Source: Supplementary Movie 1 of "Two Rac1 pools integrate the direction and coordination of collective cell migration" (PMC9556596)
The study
The authors film border cells, a small group of cells that migrates together inside the Drosophila egg chamber, in dissected, cultured egg chambers. They ask how Rac1 activity and the actin network relate to the direction and coordination of the group's movement.

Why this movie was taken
It is part of the basic description of actin dynamics, with no light activation or inhibitor. It shows one group of the shape class the authors call "balanced" (one or two large protrusions, 10-25% of the group's area). Middle panel: LifeAct-GFP, marking F-actin. Right: Sqh-mCherry, the myosin II regulatory light chain; the two polar cells at the group's centre have strong signal in this channel. Left: particle image velocimetry (PIV) computed from LifeAct; arrows give flow direction and colour gives flow magnitude (blue low, red high, scale 0-5, unit not printed). Single central plane, 10 s between images, clock 0 to 200 s. Scale bar 10 µm. The paper distinguishes protrusions from "cables", actin structures along the group's outer edge.

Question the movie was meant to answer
Where and in which direction does actin flow at the periphery of the group, and how does myosin II signal relate to it?

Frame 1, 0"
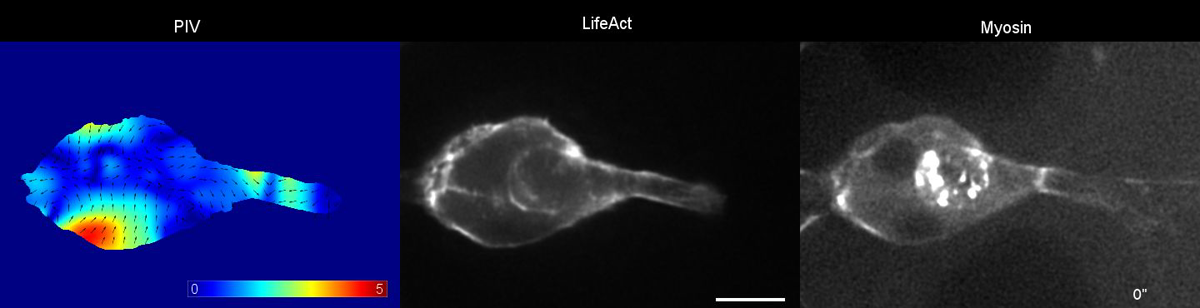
Border cells are follicle-derived cells that travel as a group, carrying two non-motile polar cells between the nurse cells toward the oocyte. In earlier work, guidance receptors raise Rac1 activity in a leader cell, building an actin-rich protrusion, while E-cadherin couples the cells and myosin II contracts the group's outer cortex. This movie asks how actin moves along that outer edge, in protrusions and cables, and whether myosin accompanies it.

The group is polarized: one cell extends a long, tapering protrusion, probably forward between nurse cells, with F-actin strongest along its sides. F-actin also outlines the periphery, forms a dense meshwork at the opposite, presumably rear, end, and curves around the polar cells.

Sqh collects in the rear cortex, along one rear flank and in a band across the protrusion's base, possibly a contractile neck or a cell junction. The intense clumps in the polar cells should not be read as peripheral contractility.

Actin flow is already uneven. It is fastest at the Sqh-lined rear flank, where arrows run largely inward from the edge, and moderate in the protrusion and on the opposite flank. That overlap suggests local contraction, but a single frame cannot show whether myosin drives the flow.

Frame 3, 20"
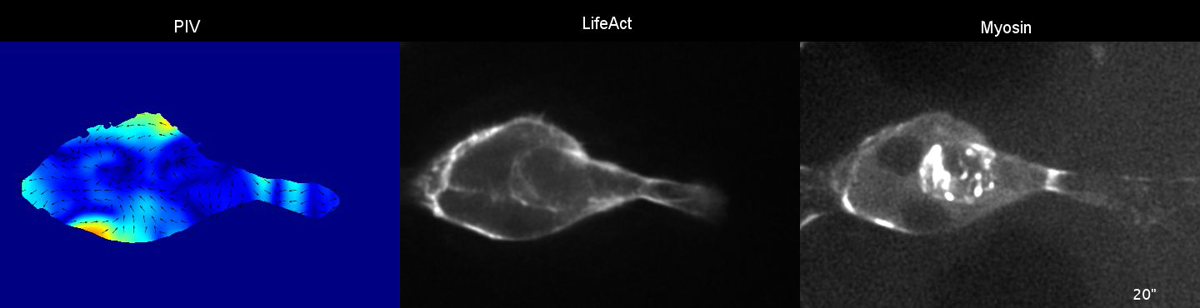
The front of the group is moving ahead while its rear holds, and on one flank myosin contracts the cortex more locally. Relative to the nurse cells, the Sqh band at the protrusion's base advances about 1.3 µm in 20 s and the rear edge hardly moves, so the group starts to stretch.

On the Sqh-lined rear flank, Sqh condenses into a brighter streak that shifts forward by a few micrometres. Actin flow stays fast there for 10 s, then weakens and narrows to the edge, turning from inward to forward along the cortex. On the opposite flank, the fast zone moves to the shoulder near the protrusion, where actin runs rearward with only faint Sqh. Bright myosin therefore does not mark every fast region; tension transmitted along a cable, or slight rotation of the group, could also move actin there.

At the protrusion's base, the Sqh band brightens and F-actin pinches in, which favours a contractile neck. Actin approaches from both sides, rearward from the protrusion and forward from the cell body, as expected if myosin pulls the network together. Flow in the protrusion slows.

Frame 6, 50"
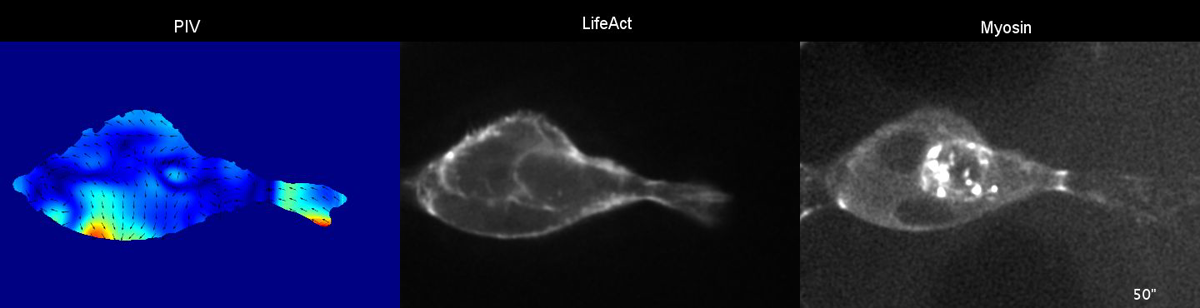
The cortex of the rear flank relaxes behind a contractile band that travels forward and then dissolves. Its Sqh streak moves toward mid-flank at about 1.7 µm per 10 s, with F-actin bright beneath it at first; it fades by 40" and is nearly gone by 50", leaving a spot at the rear corner. Actin turns with it: inward and forward flow becomes outward, and the flattened flank rounds out. Flow there remains fast after Sqh drops, so speed alone does not report contraction; the cortex is probably recoiling or being pushed out by internal pressure. The polar cells stay bright, arguing against simple bleaching.

The group keeps stretching. The neck advances another 1.3 µm through the nurse cells while the rear stays put, making the body about 2.6 µm longer than at the start, as a front pulling ahead of a still-anchored rear would do. At the neck, Sqh dims and resolves into two lateral spots, as a constricting ring cut in one plane would look.

Beyond it, the protrusion's F-actin splays into a forked tip that extends roughly 1 µm. Rearward flow quickens at the same time, fastest in one prong, which favours retrograde flow with renewed polymerization over retraction so far. On the opposite flank, the rearward flow dies away.

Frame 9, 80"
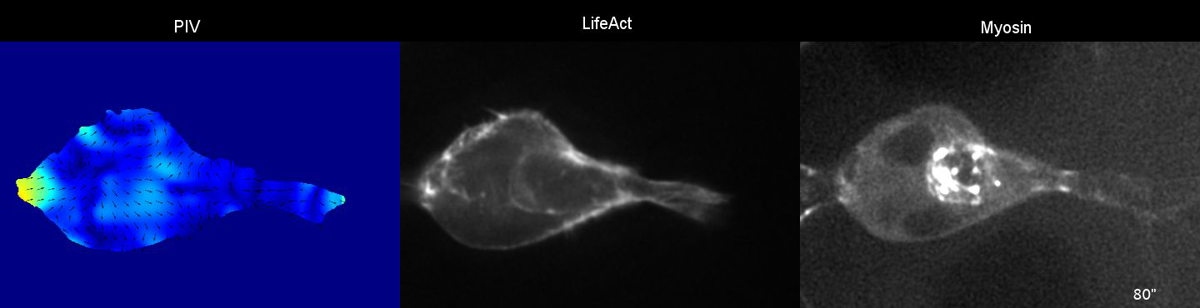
The rear of the group starts to catch up with the stretched front. Relative to the nurse cells the rear edge advances about 1.2 µm while the neck holds almost still, so the body shortens, and actin at the rear pole flows forward into the group at climbing speed. F-actin condenses there into a bright clump by 70-80". Yet Sqh does not gather with it: the spot left at the rear corner spreads into a short, dimmer arc and is near its weakest at 70-80". The rear may therefore be released from its hold and drawn in by elastic recoil of the stretched group, or pulled by myosin too sparse or out of plane to see; shrinkage of the thin trailing tip could add to the flow.

The rear flank keeps bulging, by a further 1.7 µm, with little Sqh, while its outward flow fades. Flow inside the group swings from outward to forward, in keeping with a rear that is moving up, though sparse actin makes that estimate weak.

In the protrusion, rearward flow stays fast through 60", then drops while the fork narrows and the tip gains no ground, as if one prong folds in. The neck retains Sqh, dimmer by 80". The opposite flank puts out a fine actin spike.

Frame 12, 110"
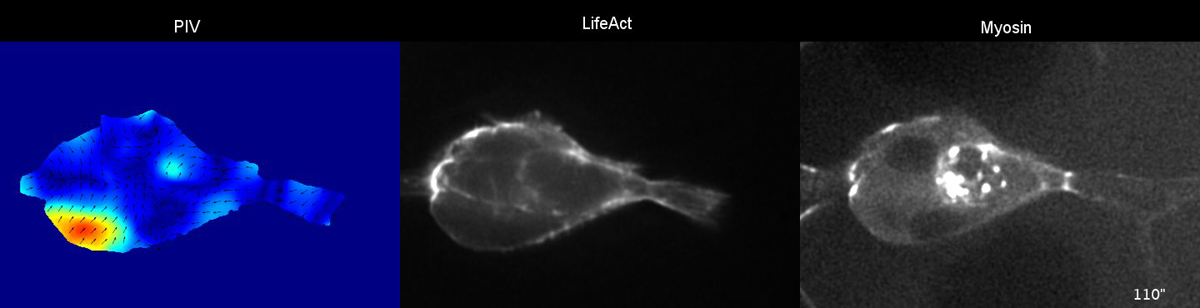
Myosin now concentrates at the rear as it advances, and a cable forms along the flank opposite the one that contracted first. From 90" Sqh at the pole brightens several-fold into two foci flanking a notch where an internal cell border meets the edge. From 100" it also lines the opposite flank, where ragged F-actin consolidates into a smoother, brighter band. The rear edge blunts and moves about 1.3 µm forward relative to the nurse cells, roughly twice the neck's advance, so the body goes on shortening; myosin is probably drawing up the rear, although that movement began before Sqh rose.

The LifeAct outline shifts less than the Sqh outline, so the LifeAct and flow panels seem to be held on the group; their arrows then show flow relative to it.

The fastest flow builds on the flank that had relaxed, reversing from outward to inward and forward with little local Sqh. The edge there has stopped bulging but has not yet retreated, and the flow map appears averaged over neighbouring frames, so part of this lead over myosin may be smoothing. Tension from the neighbouring pole could also drag this thin cortex. Flow at the pole slows, and along the new cable it stays modest.

Sqh also strengthens at the neck, while the protrusion gains no length.

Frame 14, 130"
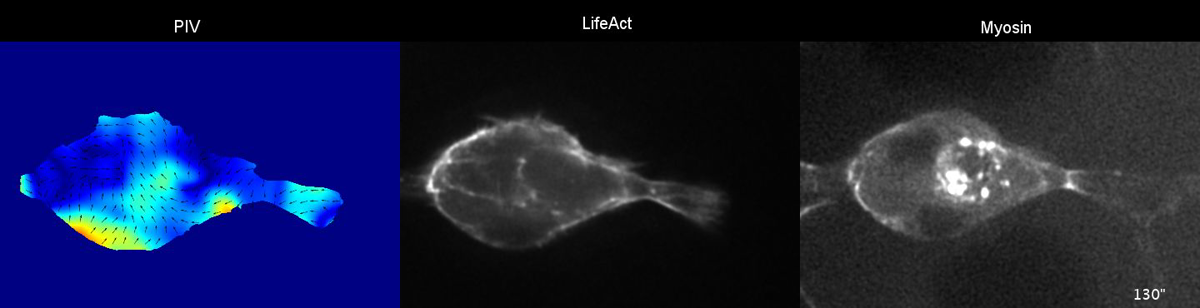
Contraction is returning to the flank that contracted first. Sqh spreads from the rear pole onto this flank, stretching into a streak at 120" and a longer, thinner line by 130", while F-actin along the edge sharpens and the rounded cortex flattens. The rear part of the edge retreats about 1.6 µm in 20 s, close to 5 µm per minute, so the inward, forward flow reports real cortical movement. Flow peaks at 120", then weakens and narrows to the edge as Sqh extends. Sqh rises in the same 20 s in which the edge moves, so it appears with the retraction rather than clearly after it; converging actin or tension could still help to concentrate it, and the pull may begin at the pole or outside this plane.

The cable on the opposite flank is short-lived: its Sqh streaks fade, and fine F-actin spikes persist near its shoulder.

Sqh at the neck merges from two spots into one, consistent with tighter constriction. Rearward flow increases in the protrusion without tip advance, and at the shoulder behind the neck. Shoulder flow meets forward flow from the rear flank and turns across the group, possibly as cytoplasm and polar cells are displaced.

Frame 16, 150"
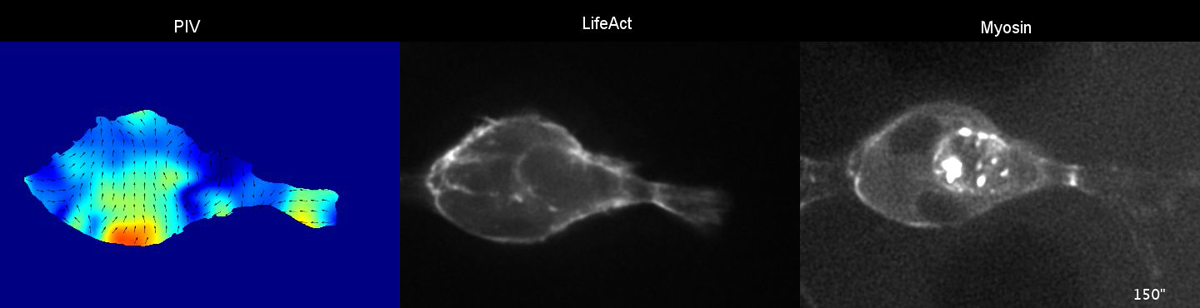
Contraction is travelling forward along the flank that contracted first, pulling that side of the group inward. The fast zone moves from the flank's rear part to its middle, slightly slower at 140" and strongest at 150", with actin running inward and slightly forward. The F-actin edge smooths and retreats, and by 150" Sqh forms a thin continuous line from the rear pole toward mid-flank, its brightest part lying a few micrometres farther forward than at 130". Here Sqh and inward flow broadly coincide, as in a contractile cable, although Sqh is not clearly brightest where flow peaks.

The flow now continues across the group and points outward at the opposite flank, which bulges slightly. The polar cells shift the same way by about 1.6 µm, while rear pole and neck advance only slightly. Nurse-cell borders behind the group shift sideways too, by roughly half as much, so part of this displacement is movement of the surrounding tissue or sample. The rest shows in the LifeAct panel as well, and is probably bodily displacement driven by the contracting flank, with group rotation as an alternative.

Sqh stays concentrated at the neck, where shoulder flow fades. Rearward flow strengthens in the protrusion without tip advance, suggesting retrograde flow or slight retraction.

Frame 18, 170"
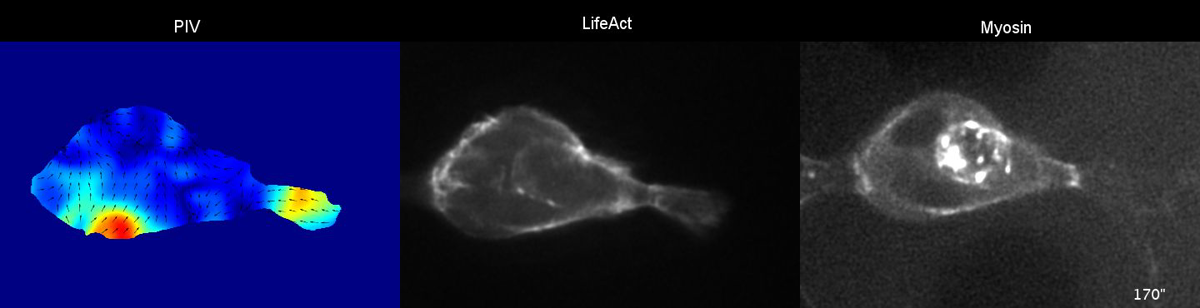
The flank that contracted first reaches its peak pull and then changes direction, from squeezing the group sideways to drawing actin forward along its edge. At 160" inward flow is at its fastest while Sqh brightens at mid-flank; by 170" the fast zone has narrowed and its arrows run obliquely forward, toward a Sqh streak now lying slightly ahead. F-actin also strengthens under that streak and thins behind it, and the front half of the flank straightens.

The actomyosin band advances about 4 µm in 20 s, near 13 µm per minute, two to three times faster than the edge itself moves in. It therefore looks more like a wave of assembly and contraction passing along the cortex than a cable simply carried by it, although fast sliding along the edge cannot be excluded; part of the forward flow may be the map following this moving band. In other cells such cortical waves arise from Rho and F-actin feedback [PMC9206115]; no Rho reporter is present here.

The displacement across the group is ending: the opposite flank bulges further, then its outward flow nearly stops, perhaps as its own cortex resists.

The rear pole creeps forward. Rearward flow in the protrusion keeps rising while its tip holds position within the group, which favours retrograde flow over retraction. Sqh at the neck again resolves into two lateral spots.

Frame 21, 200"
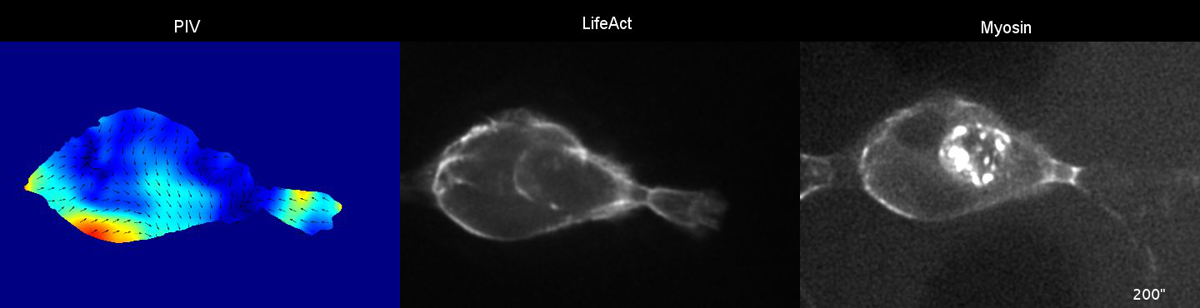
The group is starting another round of contraction at its rear, which again catches up with the neck. Relative to the nurse cells the rear edge advances about 1 µm while the neck stays put, returning the body to about its starting length. The Sqh band on the front half of the first-contracting flank persists at 180", then fades by 190" as F-actin and a thin Sqh line return behind it; by 200" both form a nearly continuous rim from that flank around the rear pole. Flow still peaks on the rear flank and runs forward along the edge, so the new band assembles where actin is already moving, at the place where the two earlier bands were seen. Sharper focus may exaggerate the recovery.

From 180", interior flow reverses: actin moves inward from the opposite flank and, by 190", outward at the front half of the first. As the opposite edge settles slightly inward and regains Sqh, its cortex is probably pushing back while the opposing front cortex relaxes.

Rearward flow in the protrusion eases by 200", with the neck still Sqh-rich and no tip advance relative to the group. Over the movie, actin flows inward, outward and along the edge; Sqh accompanies the inward phases on the flank but not every fast flow, so causation remains unresolved.

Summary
Border cells move as a group by combining an actin-rich front protrusion with a contractile outer cortex that, in earlier work, is pulled by myosin II. Here the group advances in a stretch-and-catch-up rhythm. From 0 to 50-60" the neck moves about 2.6 µm forward through the nurse cells while the rear holds; from 60" the rear follows, and by 200" both have gained about 4.5 µm and the body is back to its starting length. Meanwhile actomyosin bands travel forward along one flank. The first pulls it inward at 0-20" and dissolves by 50" as the flank rounds out. Sqh at the rear pole is weak at 70-80", then concentrates at 90-120" and briefly lines the opposite flank (100-120"). From 120" a second band spreads from the pole, flattens the first flank, reaches its front half by 170" and fades by 190"; a third forms at the rear by 200". Around 150-160" flow crosses the group and polar cells shift sideways, partly together with the surrounding nurse cells. The tip extends about 1 µm by 50" but gains nothing overall relative to the group. Sqh marks the neck throughout, probably as a contractile ring or a cell junction.

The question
The movie answers partly. The LifeAct and flow panels seem to be held on the group, so flow is relative to it, and the map appears averaged over about 30 s. Peripheral actin flows fastest along one rear flank, where its direction cycles: inward (0"), forward along the edge (20"), outward (50"), inward and forward (110-150"), then tangential (170-200"). The protrusion flows mostly rearward (50", 150-190"), and the rear pole forward at 70-100". Sqh accompanies edge retraction at 0-20" and 120-160", as contractile cables would. However, outward flow at 50" and forward flow at the pole at 70-80" are fast with weak Sqh, and Sqh at the neck persists where flow is slow. The apparent lead of flow over Sqh at 100-110" may be smoothing. One plane, one group and no myosin perturbation leave causation open.

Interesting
1. Sqh and F-actin bands run forward along the first flank at roughly 10-15 µm per minute, two to three times faster than the edge retreats, which suggests a travelling wave of activation. Each lasts about a minute, close to the 70 s mean lifetime reported for myosin puncta on border cells [PMC8547955]. Confidence is moderate for the travel, low for any regular period. Volumetric movies with a Rho activity sensor and Rok inhibition would test it.

2. Sqh persists at the neck, alternating between two spots and a band. A ring there could separate the protrusion's flow from the body's. Its persistence is clear, its function a guess. Three-dimensional imaging with E-cadherin would tell ring from junction, and laser cutting would test tension and flow exchange.

3. The neck advances first and the rear later, with the body about 2.6 µm longer at 50" than at either end, a length change that both the Sqh and LifeAct panels show. Nurse-cell features move little in that direction, so the advance is real: about 1.3 µm per minute, against a longer-term average near 0.65 in controls [PMC7200163]. The rear starts moving before Sqh builds there, so release or recoil may start the catch-up and myosin complete it. Confidence is moderate for the sequence, low for the cause; cutting the rear cortex at 60" and at 100" would test it.

